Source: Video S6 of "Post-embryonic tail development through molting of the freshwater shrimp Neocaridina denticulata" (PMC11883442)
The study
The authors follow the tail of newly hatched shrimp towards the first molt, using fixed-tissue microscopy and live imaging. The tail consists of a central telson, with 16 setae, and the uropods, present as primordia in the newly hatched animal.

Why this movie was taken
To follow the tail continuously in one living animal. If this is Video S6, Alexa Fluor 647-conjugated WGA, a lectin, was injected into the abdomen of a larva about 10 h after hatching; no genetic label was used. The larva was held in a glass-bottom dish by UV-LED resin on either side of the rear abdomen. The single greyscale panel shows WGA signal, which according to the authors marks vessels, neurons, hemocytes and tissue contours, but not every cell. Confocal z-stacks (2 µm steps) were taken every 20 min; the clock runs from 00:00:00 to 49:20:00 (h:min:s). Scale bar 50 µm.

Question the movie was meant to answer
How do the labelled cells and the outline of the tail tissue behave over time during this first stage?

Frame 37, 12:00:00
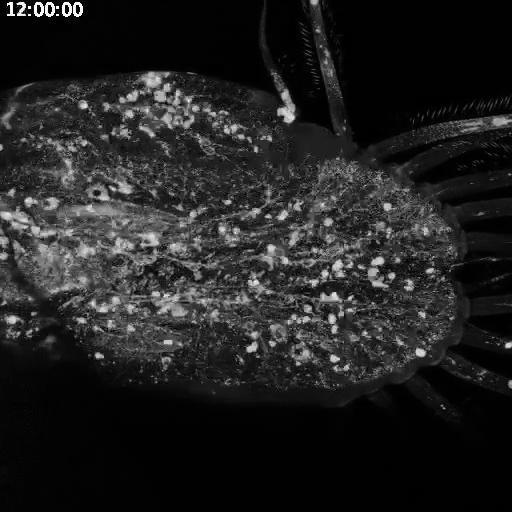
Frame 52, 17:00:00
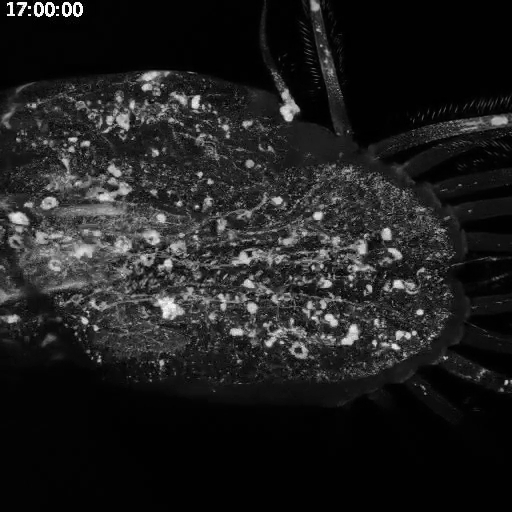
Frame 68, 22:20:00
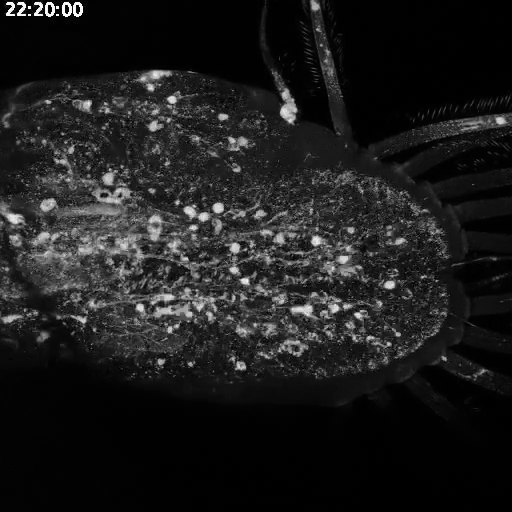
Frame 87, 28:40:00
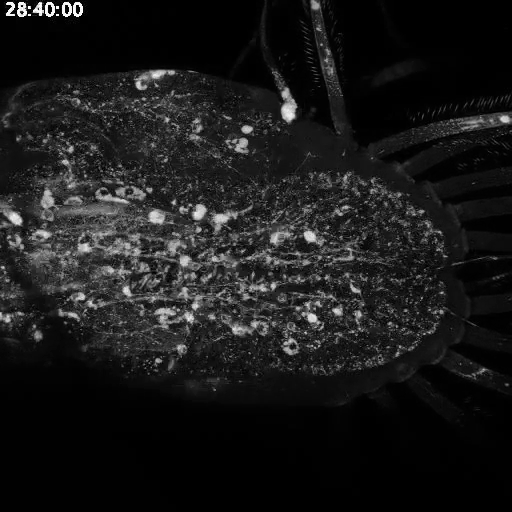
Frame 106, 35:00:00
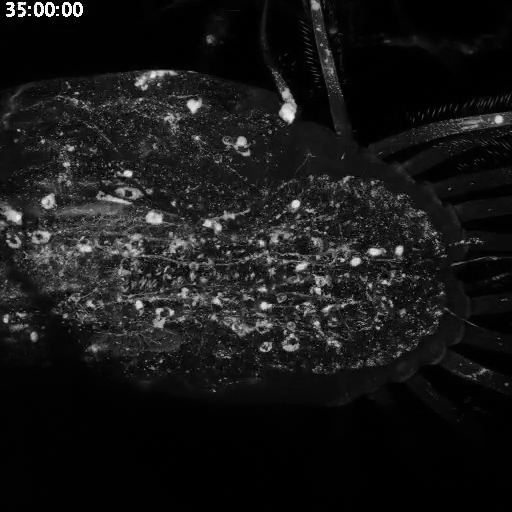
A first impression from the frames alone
Dark-centred, strongly labelled cells hold fixed sites for a day or more: possible sessile scavenger cells. Seen: a rounded body on the abdominal side of the hindgut becomes a clear ring by about 09:40–11:00. A body stays at that site within a few micrometres until 48:20, losing its dark centre later. A ring near the telson margin also persists to about 47:40. Nearby rounded cells turn over in hours. Label at the hindgut site precedes the ring. Known: fixed phagocytes and nephrocytes in crustaceans take up injected macromolecules. Inference: these may be resident cells loading lectin around an unlabelled nucleus, a different population from the mobile hemocytes. Replacement at a favoured site is the main alternative.

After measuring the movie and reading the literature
Long-staying ring-shaped cells in a shrimp tail
In one living shrimp larva's tail, two sites each held what looks like the same lectin-labelled, often ring-shaped cell for about 39 to 44 hours, while most other labelled spots came and went; unbroken identity is measured only for 20 to 22 hours, and whether these are scavenger cells is untested.

What limits the claim comes first. No uptake tracer, nuclear dye, depth data or fast imaging exists in these movies, so the scavenger reading cannot be tested. The identity test that could be run came out mixed. In 5 of 116 frame pairs at the hindgut site and 6 of 130 at the telson site, the body resembles its earlier self no better than an unrelated cell might. Also, a tracker started on 150 short-lived spots stayed within 8 pixels in 35.

What is seen is narrower but solid. Of two named sites, two hold a similar labelled body until 48:20, followed by eye through every frame. Neither has a suspect break in its last 20 h (hindgut) or 22 h (telson). Most other linked detections last one frame.

The hindgut body stays within about 5 µm from 09:40. Its ring seems to appear then chiefly because surrounding label fades: the rim gains about 10% while background falls by two thirds. Its dark centre opens and closes more than once.

The telson body is a ring earlier than first described, by about 04:40, and keeps its hole. It drifts about 20 µm during telson contraction, so it is not at a fixed site to within a few µm. Nearby landmarks disagree on whether tissue carries it. Its rim brightens by 29%, then dims. In the last three hours it breaks into globules; another proximal cell does likewise.

In the one other animal, a proximal dark-centred body lasts about 25 h by eye, with interruptions, then gives globules. No telson counterpart was found. Reproducible sites are therefore not shown.

I favour long-dwelling individual cells, about 60%; serial occupation of a site rises to 20%. The paper already names slow-moving mesenchymal-like cells near the proximal gut and arrows two in Fig. S3; one arrow falls where a body later persists in our tracks. Its wandering cells under the old cuticle (Fig. S5) behave differently. New here are the dwell times of two cells, the dark centres, the telson example and the globules.

That the hole is a nucleus is inferred. That these cells scavenge is untested: the lectin binds shrimp hemocytes in dots directly, and brightening is small or reversed. Globules could be lysosome-like, or injury from lectin or imaging.

A dextran tracer with a nuclear dye, imaged every 1-2 min in several larvae, would decide. Different hemocytes taking turns, or no tracer at these cells, would refute the reading.

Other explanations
(a) Serial occupation of a favoured site by different hemocytes: about 20%, raised after the swap test. For: 5/116 and 6/130 pairs look no more alike than different cells, and bright cells overlap the sites. Against: similar outline returns afterwards; no such break in the last 20-22 h.
(b) Fixed non-hemocyte structure (gland, duct, sensory or other tissue cell): about 15%. For: S5 has static looped midline bodies. Against: changing outline and late globules in the target cells.
(c) Artefact of projection, compression or fading: under 5% for persistence; but fading does explain most of the hindgut ring's apparent onset.
(d) Function, which overlaps with the best explanation: true resident scavengers or nephrocytes, about 20%. For: bright perinuclear material, late globules. Against: no uptake test; near-flat hindgut rim.
(e) Lectin-injured or dying cells: about 10%, may overlap. For: breakup into globules in the last hours. Against: outline kept for many hours before.

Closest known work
Nearest: PMC11883442 (source; opened in passages, with figures). Same: slow labelled cells beside the proximal gut. Left as new: dwell times for 2 cells, the dark centre, one such cell near the telson margin, and late globules.
PMC5079749 (Parhyale leg live imaging; opened in passages): transient hemocytes and motile phagocytes engulfing debris; no long-stationary cells in the passages read.
PMC5090093 (opened in passages): WGA gives dotted staining of shrimp hemocytes; isolated cells, no dwell.
PMC7683493 (opened in passages): decapod nephrocytes in gills; not tail.
PMC3268739 (opened in passages): fixed hemocytes in shrimp gill after bacteria; no live tracking.
PMC7062681 and PMC6723028 (opened in passages): crustacean phagocytosis review; injected capsules in an amphipod.
PMC4359741 (listing only): sessile hemocytes in Drosophila.

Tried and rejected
Automatic ring score as proof of ring state: failed its control, random sites pass in a median 74% of sampled frames. Template tracking alone as proof of identity: failed in part, 35 of 150 control tracks stay within 8 px. Hindgut ring onset as loading: rejected, rim nearly flat and background falling. Stepwise loading of the telson cell by passing hemocytes: trace rises gradually with overlap spikes; contact in depth cannot be judged from a projection. Telson drift as pure tissue contraction: nearby landmarks disagree and the margin estimate is noisy. First centre-search metric: drifted when the hole closed, replaced by centroid.

